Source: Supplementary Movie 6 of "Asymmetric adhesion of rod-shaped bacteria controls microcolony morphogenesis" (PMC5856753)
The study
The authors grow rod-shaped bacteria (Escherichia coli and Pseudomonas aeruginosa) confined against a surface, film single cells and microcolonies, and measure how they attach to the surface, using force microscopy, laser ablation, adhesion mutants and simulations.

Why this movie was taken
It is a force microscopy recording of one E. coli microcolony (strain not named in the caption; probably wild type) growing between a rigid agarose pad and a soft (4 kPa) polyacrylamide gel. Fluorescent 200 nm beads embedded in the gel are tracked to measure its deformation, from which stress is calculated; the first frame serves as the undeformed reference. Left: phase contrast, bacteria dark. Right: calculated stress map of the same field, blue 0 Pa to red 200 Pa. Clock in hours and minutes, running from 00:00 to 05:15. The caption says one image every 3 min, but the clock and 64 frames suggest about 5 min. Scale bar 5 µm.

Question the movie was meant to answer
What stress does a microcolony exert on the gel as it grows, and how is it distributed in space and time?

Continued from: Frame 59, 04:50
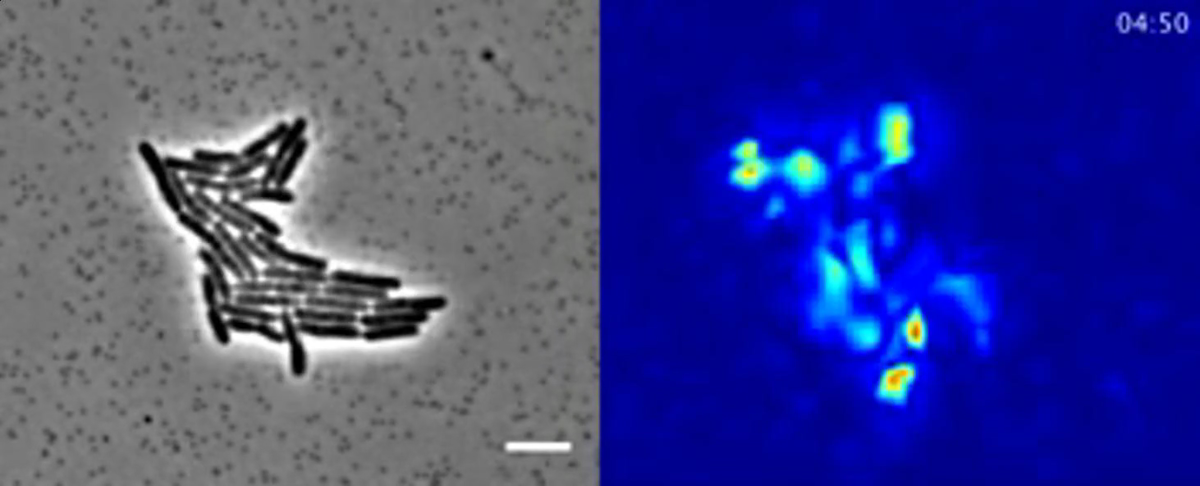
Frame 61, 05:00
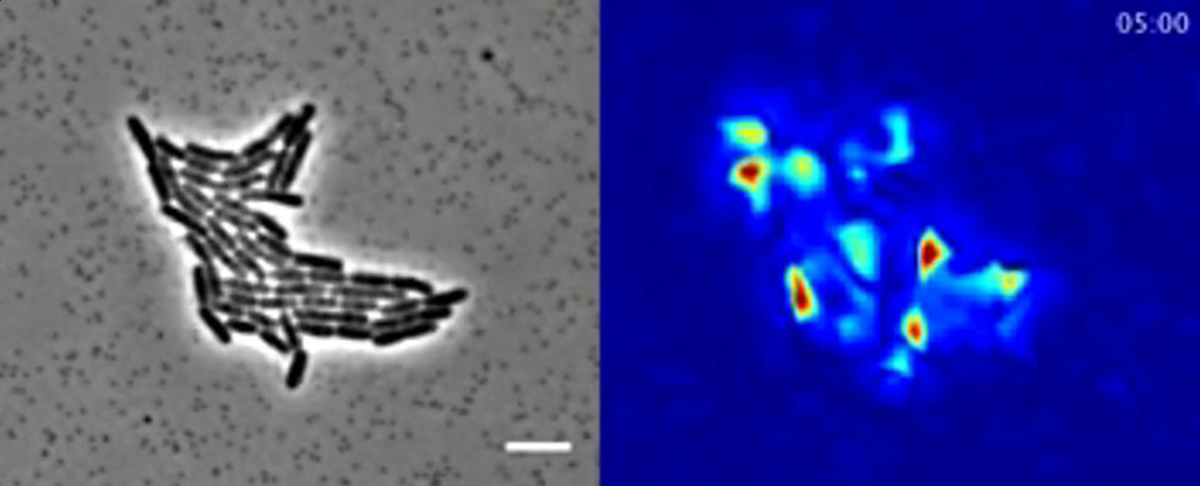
The microcolony is moving its main loads onto the sides of its cell files while its outer tips keep advancing. At the lower left, a cell kinks at what is probably its division site and its lower part pivots. Stress beside the outward-pushed joint climbs from a diffuse background to about 140 Pa and then the top of the scale, and points outward, so buckling pushes the joint against the gel and probably drags an adhesion there.

Inside the bend, stress rises from background through about 125 Pa to the top of the scale where a cell's pole meets the lower-right file. The pole then slides on by about 1 µm while the focus stays put, and the force map of this colony points the load away from the file rather than along the slide. The crowded files are therefore mainly pressing sideways into the bend. Because both foci build over successive frames, they are more credible than the one-frame peak at the upper-left flank at 04:55; a separate one appears nearer that arm's tip at 05:00.

The squeezed-out cell divides and its outer daughter tilts as stress there falls from about 150 to 75 Pa, suggesting that its contact slips. The older focus stays near 170 Pa, still the steadiest load site.

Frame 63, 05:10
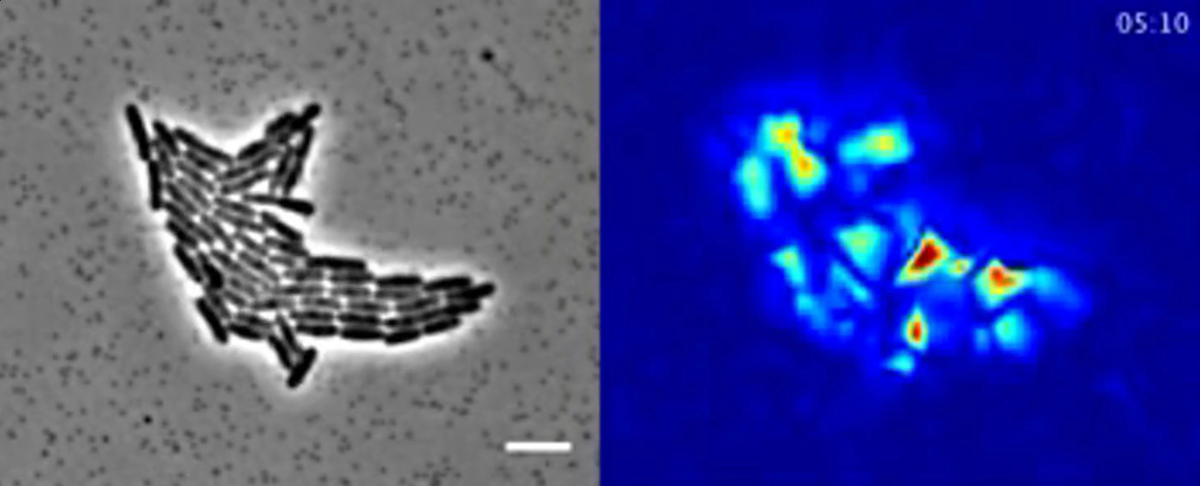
The microcolony keeps its strongest load inside the bend, while contacts on its outer flanks give way. The inside-bend focus stays at the top of the scale in successive frames and spreads along the lower-right file as the overlying cell slides up to 2 µm past; its force still points out into the bend, so sideways pressure from the files is the likelier source than drag by the slide. The file's tip advances about 2 µm at a steady pace, yet stays lightly loaded; stress well behind it rises to about 170 Pa at 05:10, and the older focus remains near 175 Pa.

At the lower left, stress beside the kinked joint falls from the top of the scale to about 140 and then 80 Pa as its cells realign with the neighbouring files. At 05:10 a cell just inside that joint turns much darker than its neighbours, so it is probably being tilted or pushed over them, out of the single layer. In other E. coli colonies in-plane compression buckles cells into a second layer (PMC4208374). Such escape could relieve the joint, along with realignment and bond slip.

The peak near the upper-left arm's tip, new at 05:00, holds at 05:05, then drops by 05:10. Load of about 140 Pa now lies farther inside, beneath poles that push up alongside the nearly stationary outer cell.

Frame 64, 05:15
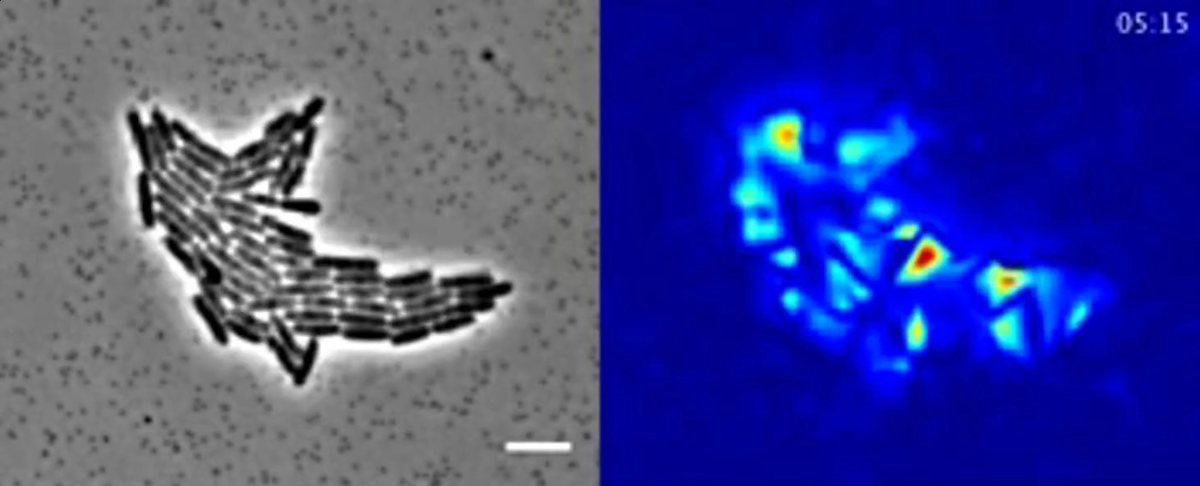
The microcolony ends the recording still growing, with a few sites carrying most of its load. The focus inside the bend stays fixed near the top of the scale, pushing out into the bend. The older focus keeps its place but drops from about 175 to 120 Pa, so the steadiest site also yields, by partial bond loss or because the packing around it changes. Just below it, the outer squeezed-out daughter folds back against its sister into a V, which may redirect the push there.

The cell beside the old lower-left kink stays dark and its dark patch widens, so it is probably still riding over its neighbours, while in-plane stress at that joint stays low, near 70 Pa.

The lower-right tip advances about 1.5 µm, with only weak stress behind it, while the main focus farther back eases to about 150 Pa. At the upper left, the paired foci merge into one near 150 Pa as an outer cell shifts outward.

Over the whole movie, peak stress rose with colony growth but not steadily: it stayed patchy, building and collapsing at separate contacts. The scale's 200 Pa ceiling hides the true maximum.

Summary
*E. coli* rods lengthen by inserting side-wall peptidoglycan under turgor. Where they stick to or press on the gel, that lengthening strains contacts and neighbouring cells. The founder grew little at first, then loaded the gel beneath its advancing half from about 00:40, reaching about 70 Pa by 01:25 as it bowed. Its daughters slipped past each other at their new poles from 01:55, moving the load. Further rounds of division, sliding and pivoting turned the chain into four paired cells by 02:45 and a compact patch of about eight by 03:25. The patch folded into an L by 03:55, then into a C of dozens of cells by 05:15. From 05:10 one cell at the lower left probably rode over its neighbours, a first step out of the single layer. Local peaks rose from about 140 Pa at 01:55-02:00 to about 160 Pa at 02:50 and 03:20, 190 Pa at 04:00-04:05, and the 200 Pa ceiling from 04:30. Loads repeatedly built and collapsed, probably as adhesions were loaded, failed and re-formed while growth continued.

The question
The movie answers this partly. The microcolony exerts stress of tens of pascals, with local peaks reaching or exceeding 200 Pa. Stress is patchy, in foci about 1-3 µm across. It begins beneath the founder (00:40-01:25) and is shared between the daughters at 02:05. By 03:55 and 04:50 it lies at outer poles, cell flanks and some interior sites, and at 05:15 at a few foci, the strongest inside the bend. Peaks rise unevenly with growth, and many foci last only minutes. This map gives no direction, but the companion force map of the same colony shows most strong foci pushing outward, some ahead of advancing poles and some sideways from cell flanks. The saturated scale hides the maximum, and load already present at 00:00 is subtracted. One colony, without adhesion mutants or adhesin labels, cannot prove that adhesion rather than pushing concentrates the stress.

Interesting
First, the older lower-right focus stays within about 0.3 µm of one place from 04:05 to 05:15 while cells slide past. Its force points out from the file's flank, not along the slide, so a steady sideways push by the packed cells is as likely as adhesive material gripping successive cells. The persistence is fairly sure, the cause is not. Tracking each cell with labelled adhesins would help separate these.

Second, from 04:35 the lower-right tip keeps advancing at 0.8-1.5 µm per 5 minutes while lightly loaded, even when a focus behind it collapses (04:45-04:50). Young leading contacts may be weak, with stronger ones forming over time. I am moderately confident of the pattern. Stress could be compared with pole age and contact time, or cells near the tip laser-ablated.

Third, growth shows no obvious slowing as stress rises: cell area doubles in about 45-55 minutes through 03:25, and the colony's footprint, gaps included, keeps doubling in about 40 minutes to 04:40. Such stress is far below the roughly 100-300 kPa turgor estimated for other *E. coli* in dilute salt (PMC3105017), so it may steer cells without limiting their growth. This is tentative. Segmenting cells and correlating elongation rate with local stress would test it.

